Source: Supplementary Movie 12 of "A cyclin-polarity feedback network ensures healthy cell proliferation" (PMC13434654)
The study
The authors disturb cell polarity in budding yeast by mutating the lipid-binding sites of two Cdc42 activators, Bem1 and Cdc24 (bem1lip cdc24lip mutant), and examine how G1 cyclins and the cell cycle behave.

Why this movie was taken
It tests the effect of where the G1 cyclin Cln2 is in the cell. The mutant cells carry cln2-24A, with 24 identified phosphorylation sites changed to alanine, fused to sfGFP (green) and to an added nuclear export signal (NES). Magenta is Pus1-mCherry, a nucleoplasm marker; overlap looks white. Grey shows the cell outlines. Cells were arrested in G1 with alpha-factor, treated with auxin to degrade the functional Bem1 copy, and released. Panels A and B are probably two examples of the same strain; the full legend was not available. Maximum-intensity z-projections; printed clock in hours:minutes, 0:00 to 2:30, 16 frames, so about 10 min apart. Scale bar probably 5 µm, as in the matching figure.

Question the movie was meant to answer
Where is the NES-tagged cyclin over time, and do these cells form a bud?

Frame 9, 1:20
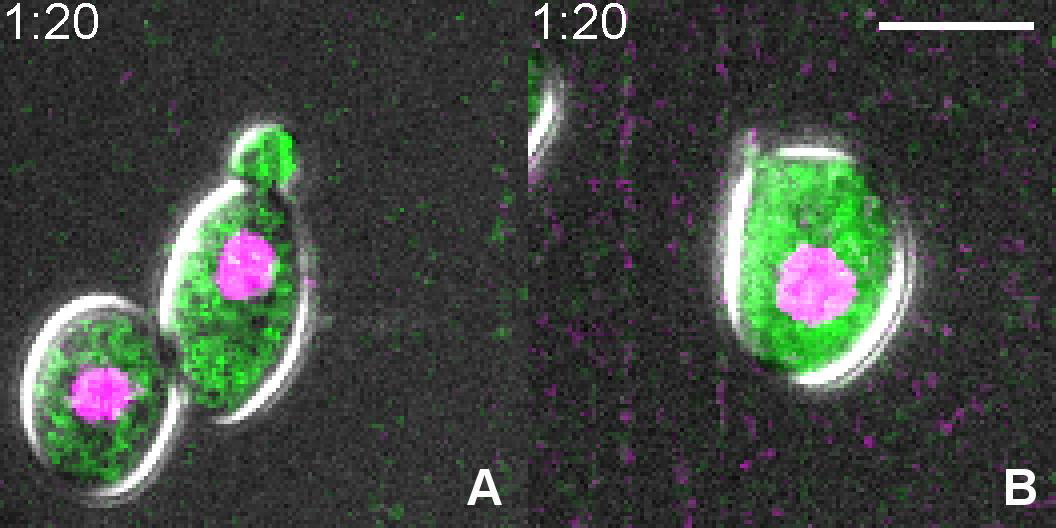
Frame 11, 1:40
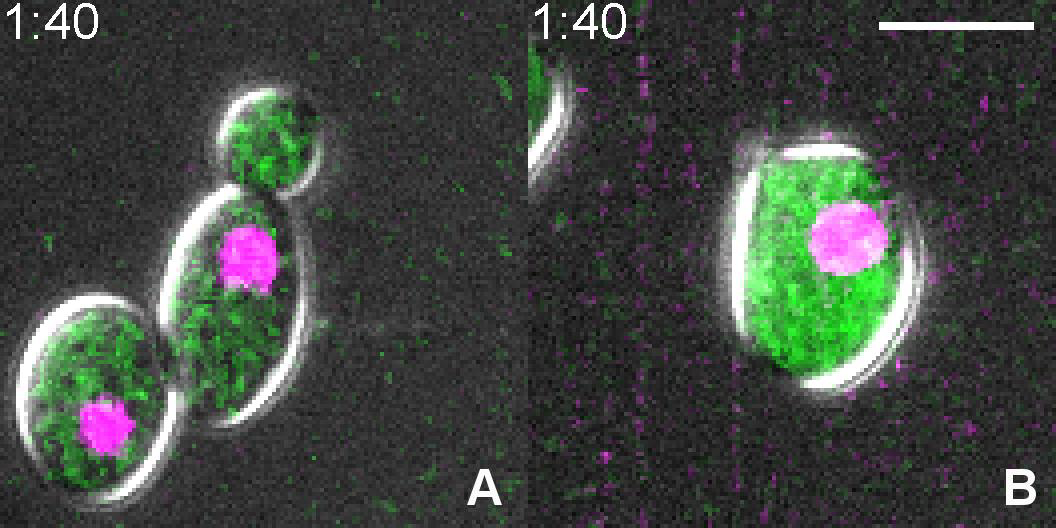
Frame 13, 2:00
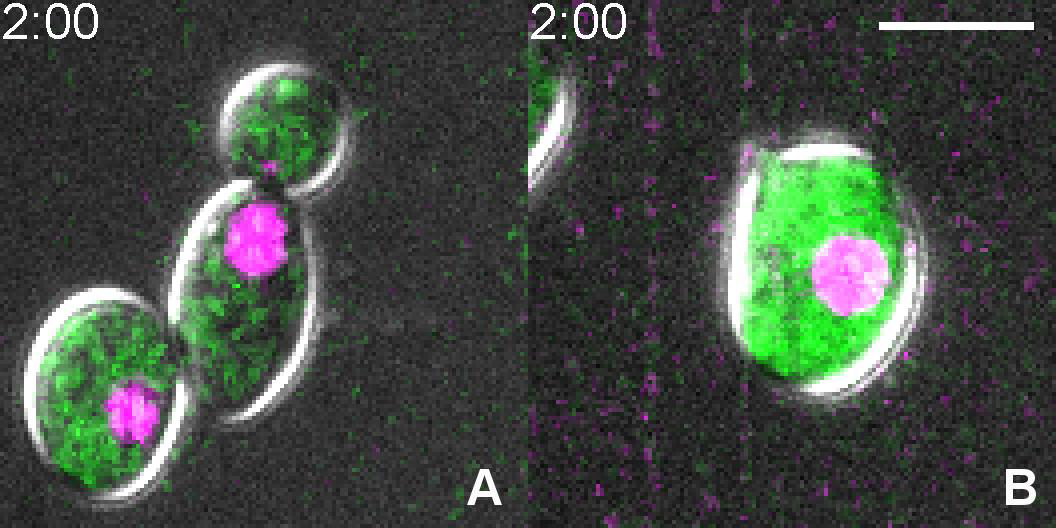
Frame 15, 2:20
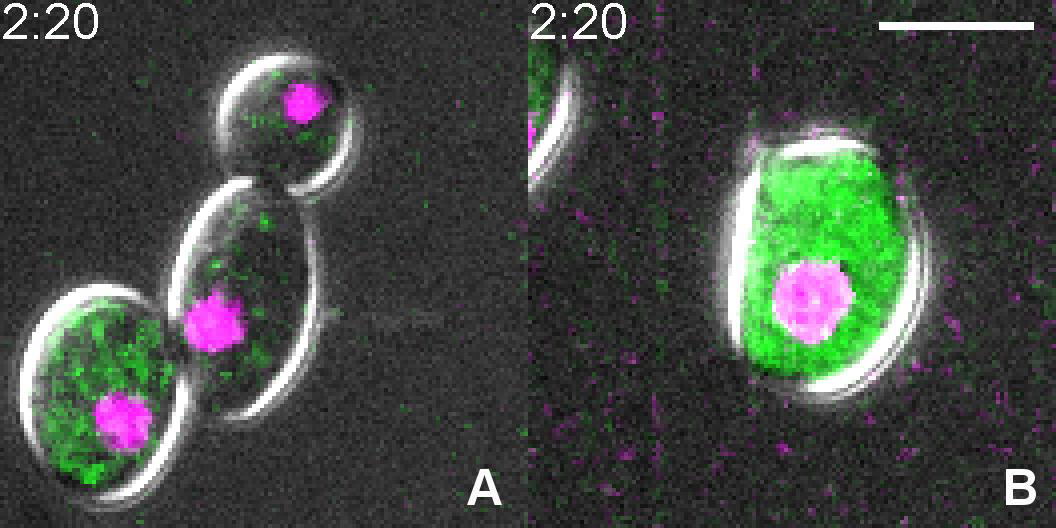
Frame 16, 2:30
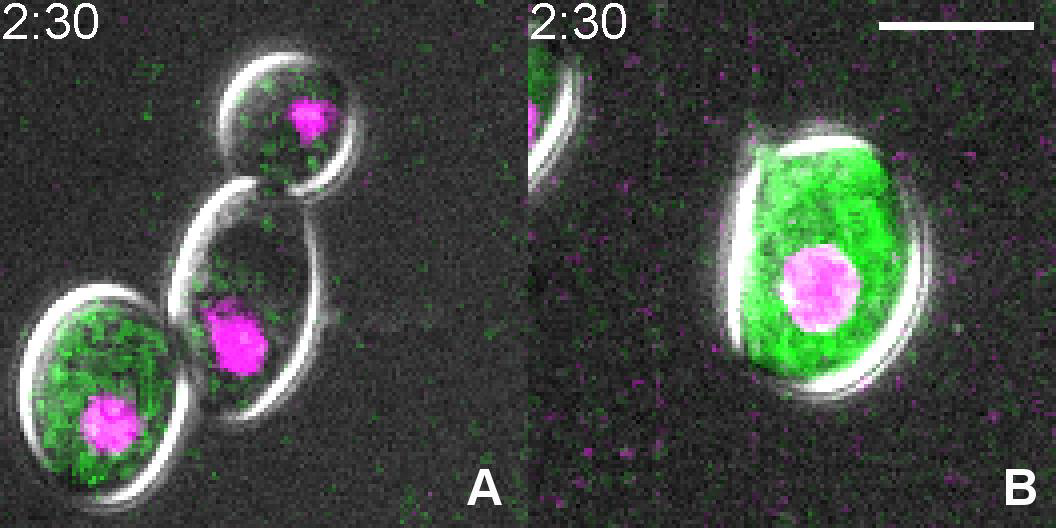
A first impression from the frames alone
The larger cell accumulates cytoplasmic cyclin and keeps growing for over two hours but never buds. Seen: Cln2-24A-NES brightens through about 2:00 and stays high to 2:30, the cell enlarges greatly, and there is one nucleus, no bud and no lasting cortical cyclin focus. Established: after Start, Clb-Cdk1 normally represses CLN2. Inference: the cell may be held before full Start despite abundant cyclin, so cytoplasmic cyclin and cell size both fail to trigger polarity. Alternatively it has passed Start but is blocked at morphogenesis while a slowly degraded protein accumulates. Cyclin may be high because the cell did not bud, rather than the reverse.

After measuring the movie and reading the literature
Budless yeast cell keeps cyclin and grows
One polarity-defective yeast cell, with a cyclin forced out of its nucleus, gained cyclin and size for two and a half hours without forming a bud; the authors already show and discuss this cell.

First, what cannot be tested: this movie has no marker of Start, S phase or mitosis, and it ends at 2:30. Whether the panel B cell is before or after Start, and whether it would bud later, is therefore inference.

The observation itself holds. Cytoplasmic Cln2-24A-NES roughly doubled, from 59 to 138 display units at 2:00, and stayed high to 2:30 while outline area grew 1.47-fold, with one nucleus and no bud (a fixed box gives 50 to 132). Clipping reached 27%, and background was constant. Strong accumulation occurs in 1 of 2 whole budless NES cells: the panel A neighbour ends only slightly above its start, after a dip (40 to 51). The panel A mother buds by 1:10 and loses its cyclin. My polarity tests find no established focus but barely detect the panel A cell before its bud, so a faint one remains possible.

Elsewhere, 3 of 3 measured budless CLN2 or 24D cells accumulate cyclin, one of them declining later. Two 24A cells without NES do not keep accumulating. Three featured budless cells in Movie 9 enlarge by eye while their spindle poles separate and later segregate.

With early Whi5 exit and Clb2 expression in budless cells of the background, passage through Start with a block at polarity is the better reading, at about 0.7. Arrest before Start remains possible. Prolonged CLN2 mRNA and a longer protein half-life in the parent mutant can explain persistence. Cyclin falls after budding in 2 of 2 budding cells measured, which fits cyclin being high because no bud formed, but does not show the direction of cause.

The paper already contains the case. Fig. 5c's bottom row is this cell. The text refers to polarized accumulation in cells attempting budding, and the rebuttal says this cell corrected its polarity but filming stopped before budding. So 'never buds' should be 'no bud by 2:30'. NES appears in the supplement only in tables.

A small lead remains. NES may sustain a cyclin lacking the 24 sites, whereas published work found Cln2 more stable in the nucleus. The weak neighbour and the few 24A cells keep it at 0.15. Measuring all budless 24A-NES cells on raw images would decide it.

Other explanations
1. Held before full Start (first reader's inference): about 0.15. For: one nucleus, high G1 cyclin, no Start marker. Against: early Whi5 exit and post-Start events in budless cells of this background, not measured in this cell.
2. Recovering, and would have budded after 2:30 (authors' reading): about 0.4; compatible with the best explanation. For: rebuttal, faint late top-right brightening. Against: no significant polarity in 5 of 5 late frames, with weak power.
3. Cytoplasmic cyclin and size fail in general to trigger polarity: about 0.1. For: 2 of 3 whole NES cells here stay budless, and most NES cells are budless at 150 min (Fig. 5g). Against: 1 of 3 buds, and NES raises the budded fraction.
4. Brightness artefact (clipping, thickness in a projection) as the full account: about 0.1. Against: flat background and falling signal in the panel A mother, though panels may be scaled separately.
5. Hidden bud: under 0.05. Against: smooth outline and a z-projection; single planes are not available to check.
Cyclin high because the cell has not budded: plausible, as cyclin falls after budding in 2 of 2 budding cells measured, but direction of cause is untested.

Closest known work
Nearest: PMC13434654 (source; opened). Same cell, same accumulation and lack of a bud in Fig. 5c; the authors add that it was polarizing when filming stopped. Nothing in the main finding is left as new; only the growth figure and the weak polarity test are added.
PMC5221467 (opened by passages): Cln2 is more stable when forced into the nucleus and exported cyclin is less stable; other cells, sites intact, no polarity mutant.
PMC3405998 (opened by passages): location decides which F-box protein degrades G1 cyclins; no polarity mutant and no 24A-NES.
PMC5536948 and PMC2797597 (not opened; search openings only): leads on cell cycle entry, polarity and Start feedback.

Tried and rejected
Cortical focus by peak/median, 30-degree sectors and first harmonic with shuffle: no reliable focus, but the positive control was barely detected, and frames 9-11 gave p 0.019-0.028 in changing directions, so this is not a firm negative. Cortex/interior ratio rejected because the bright outline covers the rim. Size of Movie 11 24A from its fading mask rejected. Absolute brightness between movies not compared. Neighbour growth by outline box (147 to 182 px wide) rejected because the box includes part of the other cell. The edge cell of panel B (9 to 56) is a cropped strip, not counted. Movie 11 bar measurement failed, so no micrometre comparison.

